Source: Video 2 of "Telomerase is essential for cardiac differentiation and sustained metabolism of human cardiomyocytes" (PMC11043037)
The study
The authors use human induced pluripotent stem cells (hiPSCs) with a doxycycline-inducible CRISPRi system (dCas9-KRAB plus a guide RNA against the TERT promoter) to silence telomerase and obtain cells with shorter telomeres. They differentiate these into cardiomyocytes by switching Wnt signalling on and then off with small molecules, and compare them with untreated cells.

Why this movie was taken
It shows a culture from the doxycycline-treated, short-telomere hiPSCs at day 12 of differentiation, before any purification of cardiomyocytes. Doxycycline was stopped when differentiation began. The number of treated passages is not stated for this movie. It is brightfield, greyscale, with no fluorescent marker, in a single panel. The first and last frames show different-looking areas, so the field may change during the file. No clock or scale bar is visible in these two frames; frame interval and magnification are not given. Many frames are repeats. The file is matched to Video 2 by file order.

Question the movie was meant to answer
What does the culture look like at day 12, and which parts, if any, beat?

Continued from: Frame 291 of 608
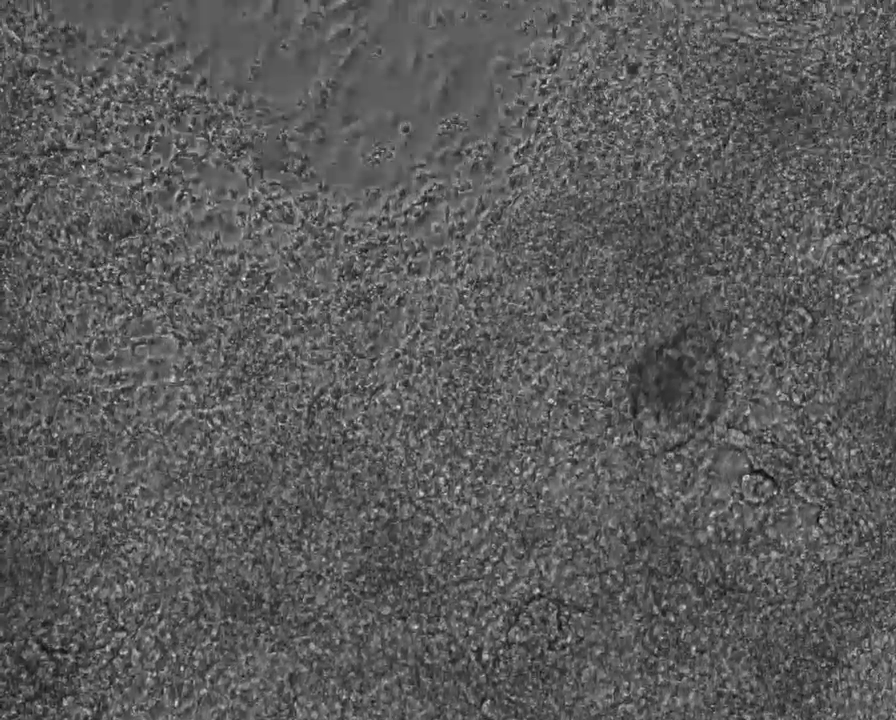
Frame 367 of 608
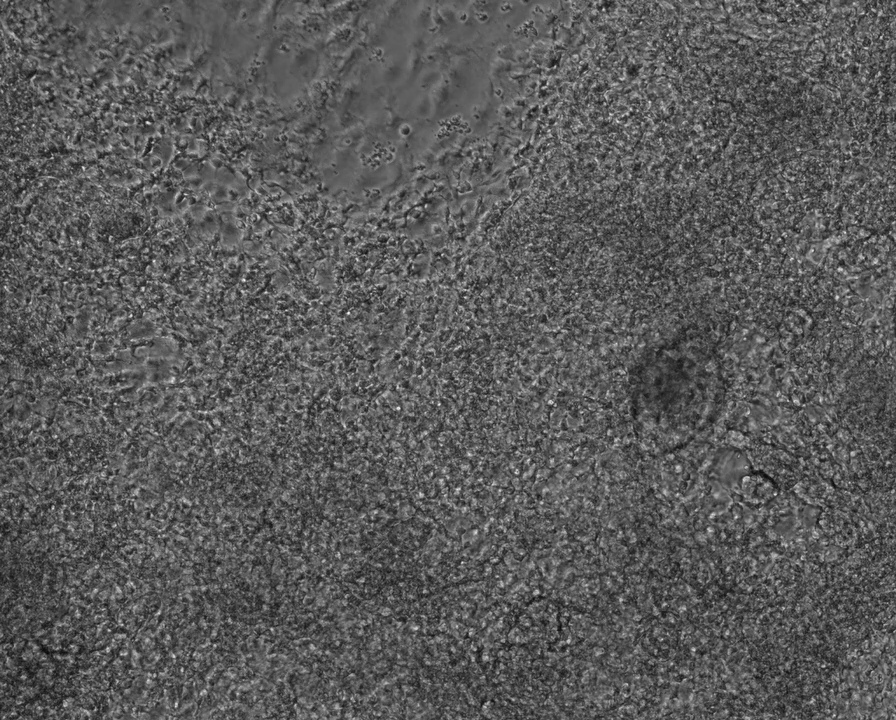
The single mound beats once during this steady stretch. Near frame 323 its lower side and the tissue joining it to the small ring-like body shift abruptly, the ring-like body moving too, and both ease back to rest by about frame 340. Some ten frames after the mound, a patch of layer at the edge of the view beyond the gap also contracts, and a weaker twitch appears in the layer well away from the mound. The gap's margin and most of the flat layer stay still.

Contractile cells are therefore not confined to thick mounds; some probably lie within the layer itself. The mound's delay before the edge patch could be slow conduction through poorly coupled cells or two pacemakers that happen to be close in time, and one beat cannot decide. As image detail recovers after the move, the mound's interior proves mottled and dense across most of its width, so the one-sided core I described was partly lost detail. The gap also holds small clusters of rounded cells, probably dying or loosely attached, and faint flat forms that could be thinly spread cells or leftover matrix.

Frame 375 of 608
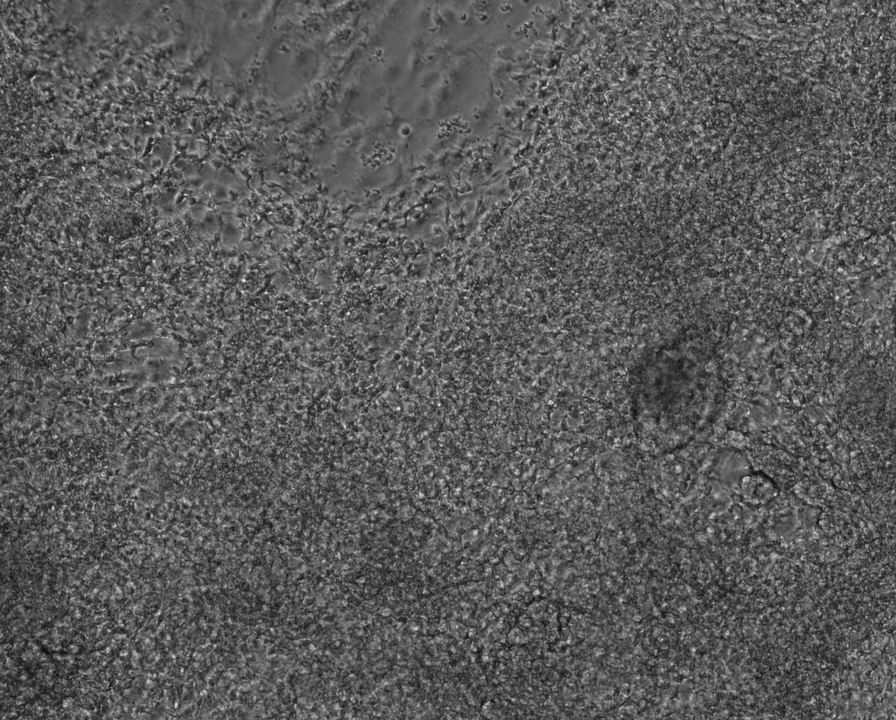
The tissue is at rest over these few frames. The single mound keeps its rim and mottled interior, the ring-like body stays at the same distance from it, and the cells lining the gap neither draw together nor spread into it. The mound has recovered fully from its earlier twitch, as expected of cardiac tissue between beats, with calcium low and sarcomeres relaxed.

The rounded clusters on the bare patch also hold their place, which suggests that they are resting on or stuck to the substrate rather than drifting in the medium, though this says nothing about whether their cells are alive. The sparse cells at the gap's margin did not move when the mound contracted either, so the mound's pull probably does not reach them through the thin layer.

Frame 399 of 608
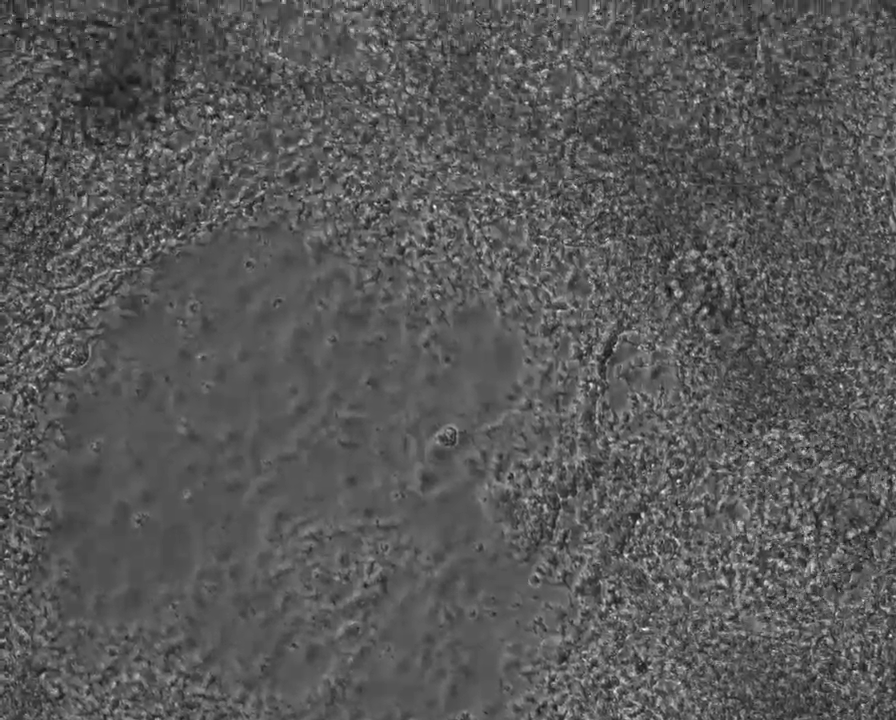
The single mound contracts again just as the field starts to move, near frame 379, with the same pattern of movement as its beat near 323. About ten frames later, the patch of layer beyond the gap that twitched after the mound last time is contracted again, and it has mostly recoiled by now. The same order and nearly the same interval, about 55 frames, make this a rhythm, and suggest that the mound and the patch are loosely coupled or share a pacemaker, although two similar independent rates remain possible. Blur makes the exact onsets uncertain.

The gap is now visible almost whole, as a large rounded clearing enclosed by dense tissue. Along its far side the layer ends in a fairly smooth arc, with cells lined up parallel to it, and on one flank a dark ridge suggests a fold or thickened strip. I earlier favoured cell loss or incomplete coverage because the margin was ragged, but this smoother arc makes tension-driven retraction a plausible contributor, perhaps after cells were lost. Thin, patchy material remains inside, either flattened cells or leftover matrix. The margin does not visibly open or close.

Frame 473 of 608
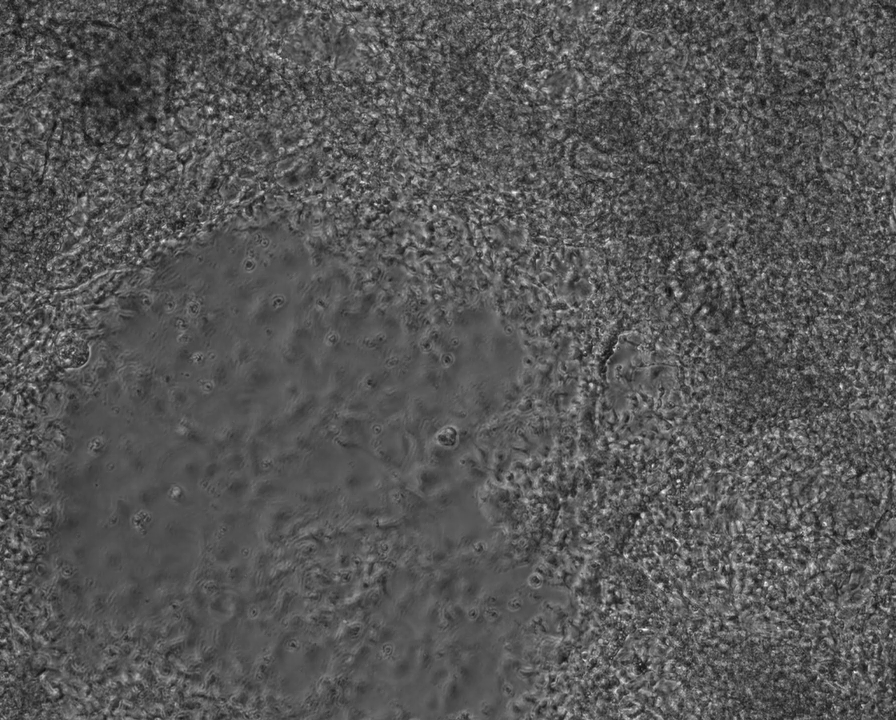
The layer beside the clearing beats again in this steady stretch. Near frame 444 a broad patch beyond the dark ridge pulls in toward its centre and recoils over about fifteen frames, some 55 frames after its last contraction. The dense mound beyond the arc and tissue at the clearing's opposite border contract within a frame or two of it. Most of the layer between them stays still, so the shared timing could mean excitation that crosses without much force, or coincidence between separate pacemakers. The pull largely fades before reaching the clearing's margin, which neither opens nor closes.

Inside the clearing, one small round body creeps steadily away from the bright cluster throughout, at an even rate before and after the beat, while nearby bodies stay put. It is probably a loose dead cell or fragment carried by slow flow rather than something pulled by the beating tissue; slow crawling is less likely but not excluded. The bodies that stay put are probably attached or settled. As detail recovers after the move, faint thread-like forms appear on the clearing's floor, perhaps leftover matrix or thin cell processes, which would fit an area once covered by cells.

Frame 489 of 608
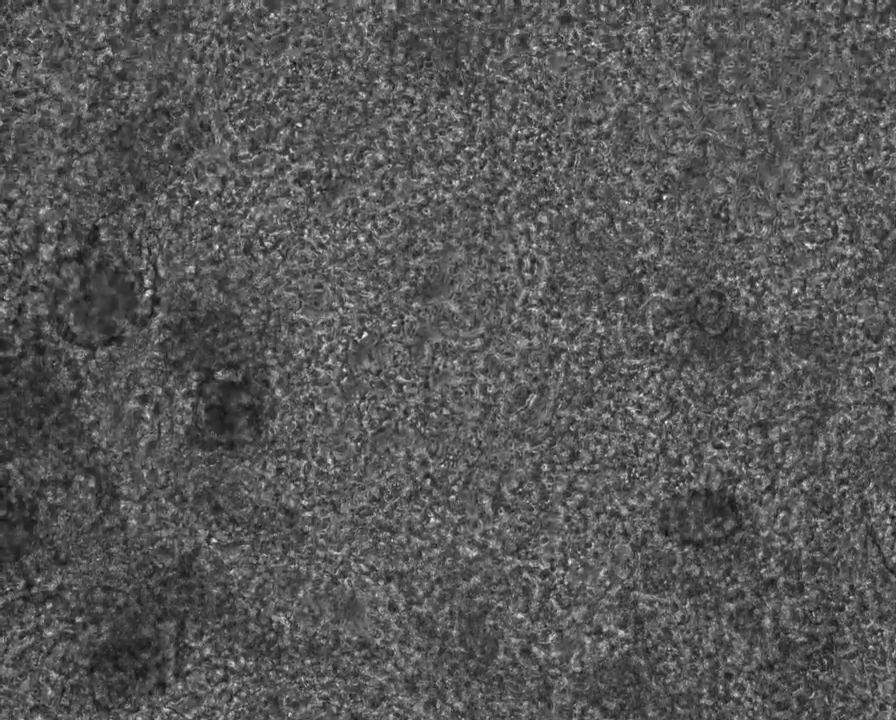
The tissue shows no beat of its own here. The field was moved quickly away from the clearing, then slowed to a slight drift, and the mounds, the small ring-like body and the layer kept their spacing. A twitch during the fast part would be missed.

Beyond the clearing's arc, the cells form a nearly unbroken, crowded layer, so the clearing looks like a local defect, whether from cell loss or retraction, rather than a sign of poor coverage throughout. Within this layer, several mounds have condensed close together on one side, while a single oval mound stands apart. One of the group has a dark rim around a smoother, paler interior, which could be a dome rising out of focus or a partly fluid-filled body; its neighbour is more uniformly dense and probably thicker. Continuous tissue between mounds could carry excitation if its cells were cardiac and coupled, but also anchors them against weak pulls. They have been nearly steady too briefly to exclude slow beating.

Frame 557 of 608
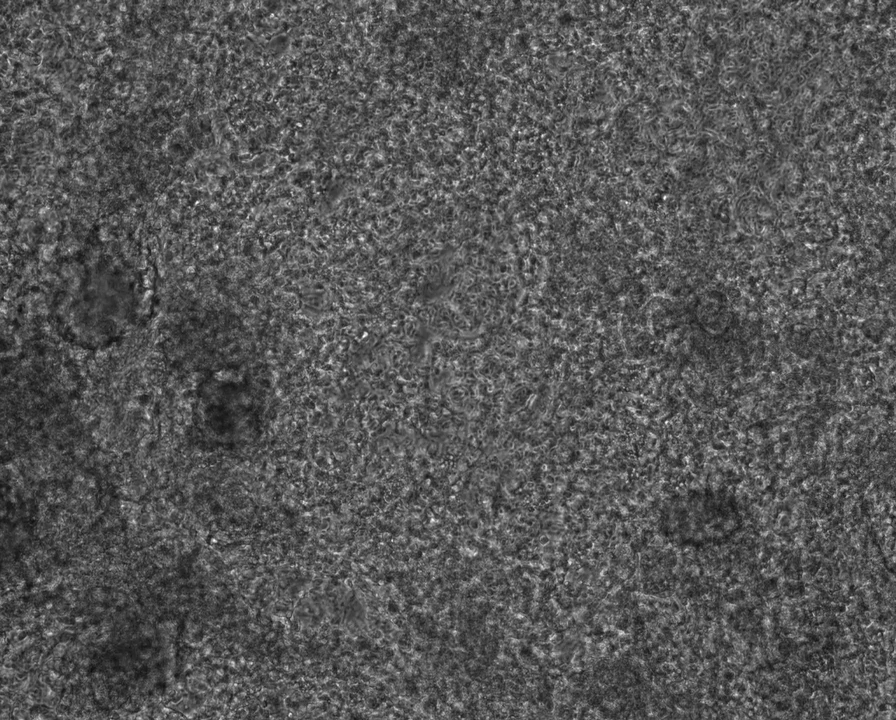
Two parts of this crowded layer beat once while the field is steady. Near frame 515 a patch at one edge of the view and, at almost the same moment, a dense mound on another side with the layer next to it contract, then relax by about frame 530. This mound is the one beyond the clearing's arc, which contracted about 72 frames earlier with the same pattern, so it keeps a rhythm. The crowded sheet between the two sites, the isolated oval mound and the small bright cells there are not tugged.

Those scattered cells are useful markers: if this layer were a coupled sheet of cardiomyocytes, a shared beat should displace many of them together and then let them recoil. Instead only about a tenth of the view moves at once. Dense, continuous coverage is thus mostly non-contracting here, probably non-cardiac or too immature to shorten, with contractile islands embedded in it. The near-simultaneous start could reflect thin conducting paths between the islands, or chance. The pale-centred mound shifts only weakly, which may be a small twitch or a passive tug. Any effect of short telomeres cannot be read from this culture alone.

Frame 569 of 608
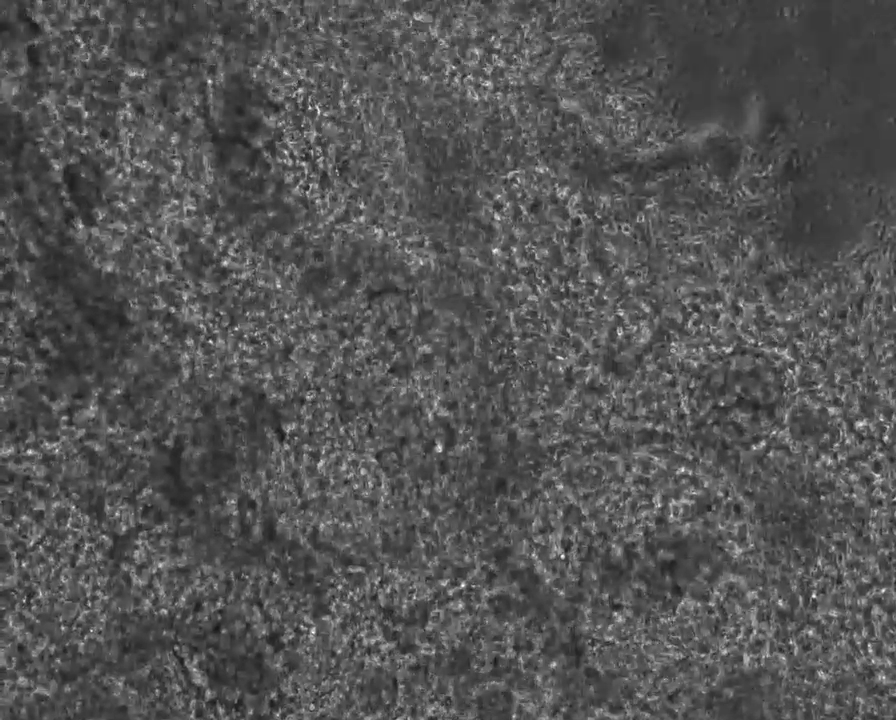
As the field slows, a broad patch of newly exposed layer next to the paler swelling appears to be contracting: in the last frames its cells are drawn inward while the surrounding tissue keeps its spacing. Motion blur hides whether it started earlier, and no recoil is in view yet.

This layer is less even than the sheet just left behind, with several dense patches and a broad, paler swelling bounded by an arc of aligned cells. It ends at another nearly bare area, which is separate from the earlier clearing because the field has moved on by about two of its own heights. Gaps therefore recur along with dense growth, which weakens my reading of the clearing as an isolated local defect. A tapered tongue of tissue projects into this bare area, blurred as though raised off the substrate. It is probably a partly detached flap or a strand left as neighbouring cells retracted or were lost. Its tip keeps its position at the margin, so the nearby contraction does not visibly reach it.

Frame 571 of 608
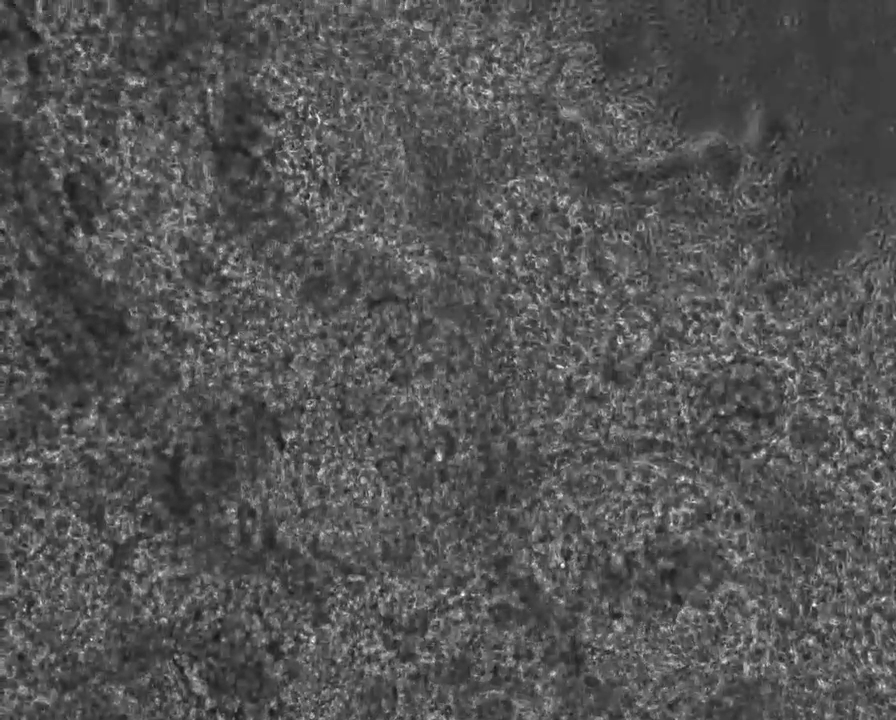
The patch of layer beside the paler swelling stays contracted over these two frames, close to its strongest pull, while the arc of aligned cells, most dense patches and the tongue's tip hold their positions. Differences in the dense patches are mostly changes in fine texture as image detail recovers after the move.

A held contraction of this kind fits sarcomeres still activated by raised calcium, though cardiac identity remains inferred from movement.

The sharper view suggests that the tongue continues into a curved ridge along the layer's edge, so it may be part of a lifted or folded margin rather than a separate strand. Such a lip could form where cell tension exceeds adhesion to the substrate, which requires no cardiac contraction.

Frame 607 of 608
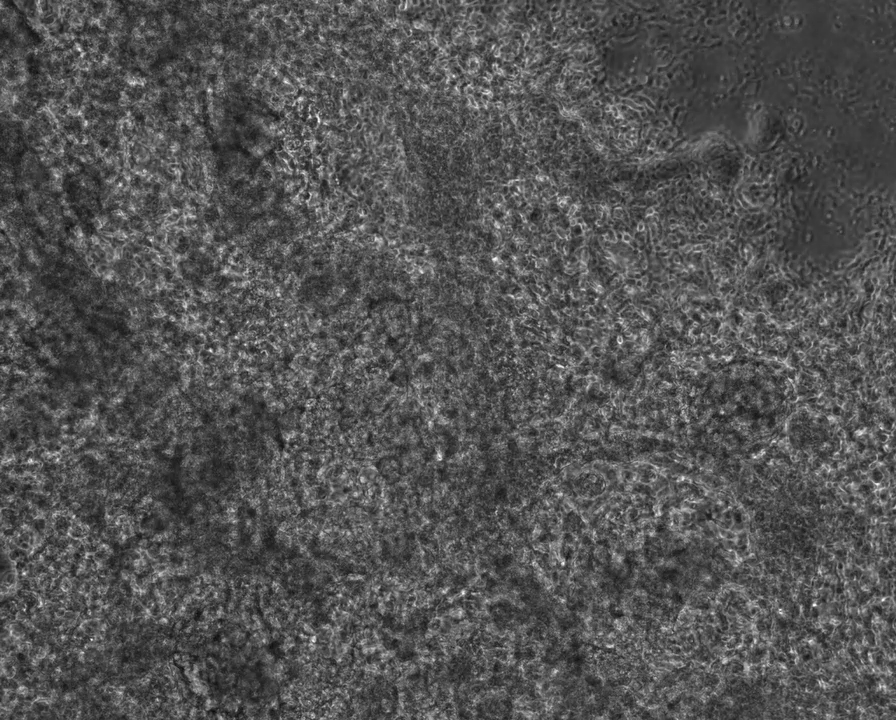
The contracted patch beside the paler swelling relaxes by about frame 580, its cells moving back outward together, and a smaller twitch follows along the arc near frame 583 before the tissue settles. From then on the layer, dense patches and arc are still to the end. The tongue's tip is not visibly tugged at any point.

The sharpening detail supports a lifted or folded margin: the tongue is continuous with the curved ridge and ends in a rounded, thicker tip, probably where the edge has rolled up under its own tension. The gap beside it also holds many small bodies, likely debris or leftover cells, which would fit an area once covered by cells.

Across the areas viewed, this culture does beat, but only in scattered islands: mounds and patches of layer contract and recoil, several of them repeatedly, about every 55 to 100 frames, while most of the dense tissue between them stays passive. Islands with different rates suggest poor electrical coupling. Sparse cardiomyocytes among non-cardiac cells would explain this most simply, and immature conduction could add to it. Separating these, or blaming short telomeres, would need cardiac markers and the untreated culture.

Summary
The culture is a mixed population from hiPSCs whose telomerase had been silenced before differentiation. In comparable protocols, cardiomyocytes often beat by day 12, as calcium entry triggers sarcomere shortening and gap junctions spread excitation. Here, cells had condensed into many separate mounds within a granular layer, some joined by multicellular strands (frames 1–99). The field was moved repeatedly, always onward, so much of the apparent change is new tissue, not development. In every long steady stretch, small local contractions rose within a few frames and recoiled over about 10 to 20. They occurred in a large mound, a strand with its mound, and a thick mass (frames 35–73); in the corded mound, the oval mound and their neighbours (frames 105–193); in two mounds in turn (frames 229–279); in a single mound and the nearby layer (frames 323–341, and again from 379); beside a clearing (frames 443–461); and in patches of crowded layer (frames 515–530 and 569–587). Tissue between these sites mostly stayed still. Later areas combined a crowded layer with nearly bare clearings (frames 291–473 and 569–607). One small body drifted steadily across a clearing (frames 401–473), probably carried by the medium.

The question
The movie answers this well for the areas viewed. The culture is dense, uneven tissue with compact mounds, connecting strands and ring-like bodies (frames 1, 99 and 279), and crowded layers broken by clearings (frames 473 and 607). Some mounds and some patches of layer beat; most of the layer does not. Only about 2–13% of the view moved clearly at any one time, and 6–18% over a whole steady stretch. In the companion movie of the long-telomere culture, by contrast, nearly the whole view moved with each beat, which fits far fewer or less connected cardiomyocytes here. Rhythm is shown by repeats at one place with the same pattern: a large mound near frames 35, 105 and 175, the corded mound near 105 and 168, the single mound near 323 and 379, and a dense mound near 443 and 515. Rates in beats per minute cannot be given, because the frame interval is unknown. Without cardiac markers the moving cells are identified only by their motion, and one culture cannot prove that short telomeres caused the difference.

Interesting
First, neighbouring islands beat at different intervals, from about 55 to 100 frames, and two that started together near frame 105 were several frames apart at the next beat (frames 99–193). They probably pace themselves because non-cardiac cells or sparse gap junctions isolate them; I am fairly confident of the independence, less of its cause. Elsewhere, sites did start together (frames 443 and 515), so some may be coupled. Calcium imaging with connexin 43 and troponin staining would separate these.

Second, the strand and cord share in the contractions (frames 49–63 and 165–185), but the pull fades before reaching the mound at the cord's far end. The cord may be partly contractile or merely towed. Point stimulation of one mound with calcium imaging would test whether it carries excitation. In other hiPSC cultures, pre-epicardial cells draw cardiomyocytes into dense, connected aggregates [PMC8370973]; whether such cells shaped these mounds could be tested by WT1 staining.

Third, the clearing has a smooth arc along one side and patchy material on its floor (frame 473), and a separate gap has a raised tongue (frame 607). Cell loss followed by tension-driven retraction is plausible, but neither was seen happening. Time-lapse from earlier days with death markers, plus staining for matrix and adhesions, would separate these from incomplete coverage.

